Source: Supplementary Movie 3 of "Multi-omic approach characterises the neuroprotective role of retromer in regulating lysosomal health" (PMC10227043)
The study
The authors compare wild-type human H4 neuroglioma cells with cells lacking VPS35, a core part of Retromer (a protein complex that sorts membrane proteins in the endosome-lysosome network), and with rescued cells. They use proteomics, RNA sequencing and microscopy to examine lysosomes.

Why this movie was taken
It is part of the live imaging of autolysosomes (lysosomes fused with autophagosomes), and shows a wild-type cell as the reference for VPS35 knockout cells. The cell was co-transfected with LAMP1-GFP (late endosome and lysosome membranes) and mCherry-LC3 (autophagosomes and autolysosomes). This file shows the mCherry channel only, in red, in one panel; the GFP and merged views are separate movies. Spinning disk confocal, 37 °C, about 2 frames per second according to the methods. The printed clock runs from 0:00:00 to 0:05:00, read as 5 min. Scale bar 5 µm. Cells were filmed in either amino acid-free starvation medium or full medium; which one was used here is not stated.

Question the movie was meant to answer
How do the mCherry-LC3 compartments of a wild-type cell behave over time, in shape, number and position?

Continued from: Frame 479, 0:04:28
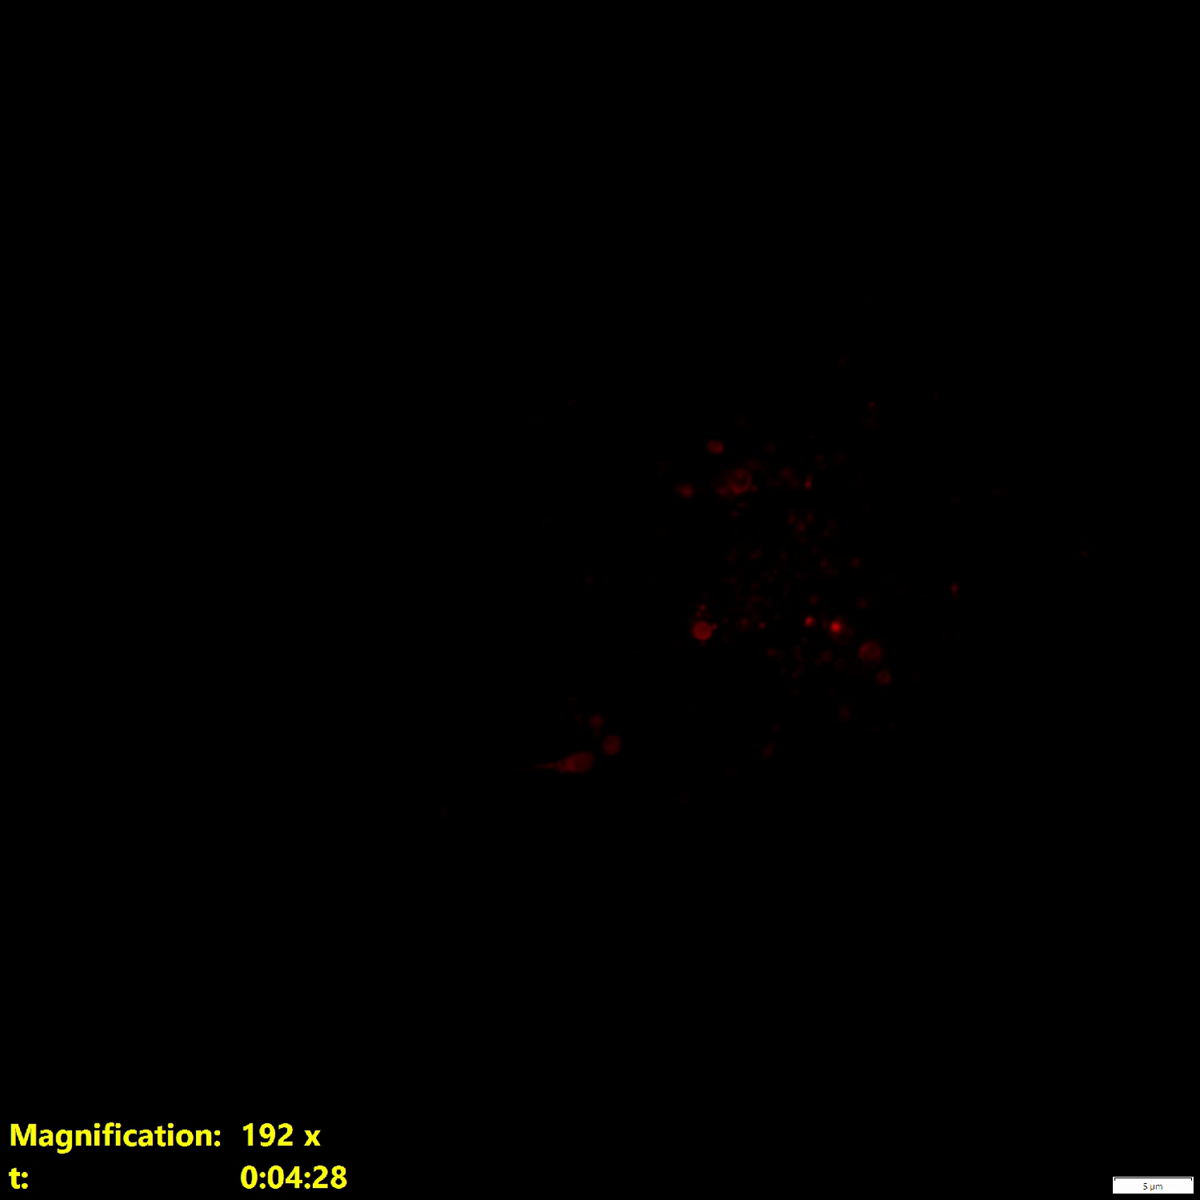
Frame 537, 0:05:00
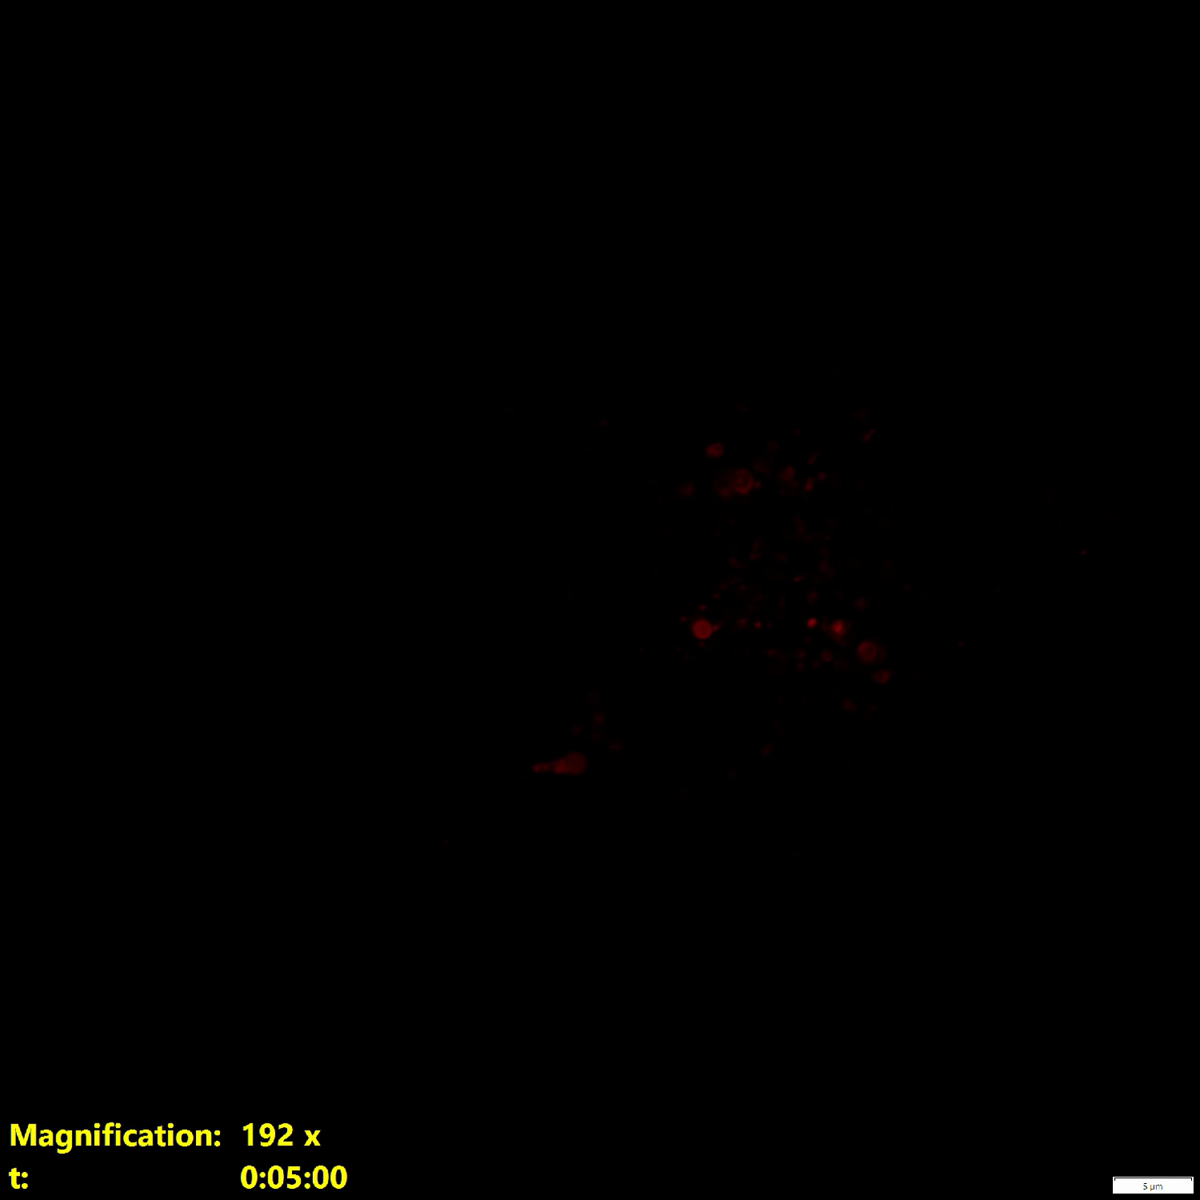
The cell keeps pulling the pointed autolysosome in one direction until the movie ends, and the load now seems to reach the whole body, which creeps about 0.6 µm toward its process. From about 4:42 to 4:54 the tubule's end is forked, one prong curling aside, as if two sites near the tip were being pulled apart. By 5:00 it is shorter and thicker, with a small knob at its tip. Membrane gathering during partial retraction could explain this, as could a docked punctum or early constriction, but no scission is visible.

Its two neighbours fade, one by about 4:44 and the other only after 4:54, probably by leaving focus rather than fusing. The opposite-flank punctum moves about 4 µm inward by 4:42, fastest at roughly 0.9 µm/s after 4:37, fitting dynein; it then dims among other compartments and can't be followed securely. The restless outer pair barely travels and dims.

Over five minutes, this wild-type cell keeps most large compartments anchored and separate, moves a few bidirectionally and keeps one autolysosome tubulated almost throughout, with no clear fusion or fission.

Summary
This neuroglioma cell keeps its autophagic compartments distinct, anchors most large ones, moves a few along stop-start paths and keeps one autolysosome tubulated almost throughout. mCherry-LC3 marks autophagosomes and, because mCherry survives acid, autolysosomes. Small puncta crowd a probably perinuclear cluster, with larger bodies of 1–1.5 µm at its edge and beyond. One outlying body has a complete LAMP1 rim in the companion view. Its tubule, faint in mCherry, is there from 0:00, grows from about 6 to over 10 µm by 0:39, recoils at 1:27 and retracts between 2:06 and 2:18. A second tubule leaves its cluster-facing side from 2:24 to 2:49 while one regrows outward; that one shortens at 3:18, and a new process in a new direction lasts from 3:41 to 5:00. Motors pulling against membrane tension probably cause this. One punctum runs outward, then about 7 µm inward at 0.8 µm/s (2:44–2:52), consistent with kinesin and dynein alternating. An outer pair of docked compartments reverses repeatedly, yet ends over 4 µm nearer the bodies above the cluster. No fusion or fission is clearly visible.

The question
The movie answers partly. Shape: most large compartments remain round or ovoid, while one tubulates (compare 0:12, 2:12, 2:45 and 4:15). Position: most large bodies shift by no more than about a micrometre over five minutes, whereas some smaller ones travel several micrometres in both directions (2:33–2:52). Number: large bodies stay roughly constant. Fewer small puncta are visible by 5:00, but total signal halves, and with that allowed for their number shows no clear fall; bleaching or focus is likelier than clearance. mCherry alone hides much of the tubule and cannot separate autolysosomes from autophagosomes; the LAMP1 view is needed for both. This is one cell, its medium is unstated, and it shows nothing about VPS35 loss.

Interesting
The tubule is dimmest in mCherry when longest (0:39–1:22) and brightens each time it shortens (1:30, 2:10, 3:20), perhaps because a shorter tubule is wider. This may be lysosome reformation without completed scission: elsewhere, reformation tubules are extended by KIF5B and cut into proto-lysosomes [PMC6697732], and over 90% of LAMP1 tubules induced by VPS34 inhibition contained mCherry from mCherry-LC3 [PMC4585463]. I am confident of the tubulation, unsure of its function. Test by depleting KIF5B or depolymerising microtubules, and by longer filming for scission.

The outer body is two docked compartments, one rich in LC3 and one in LAMP1, that roll round each other for most of the movie without visible mixing. Fusion may be limited by tethers or SNAREs. Confidence is high that they stay distinct while in focus, low about the cause. Test by exchange of luminal dextrans, with and without HOPS depletion.

Large filled bodies differ in LAMP1: the tubulating one is rimmed, the bright round one on the cluster's flank is not. The latter could be an unfused autophagosome or a LAMP1-poor autolysosome. Confidence is low. Test with z-stacks, a pH or protease probe, and bafilomycin.

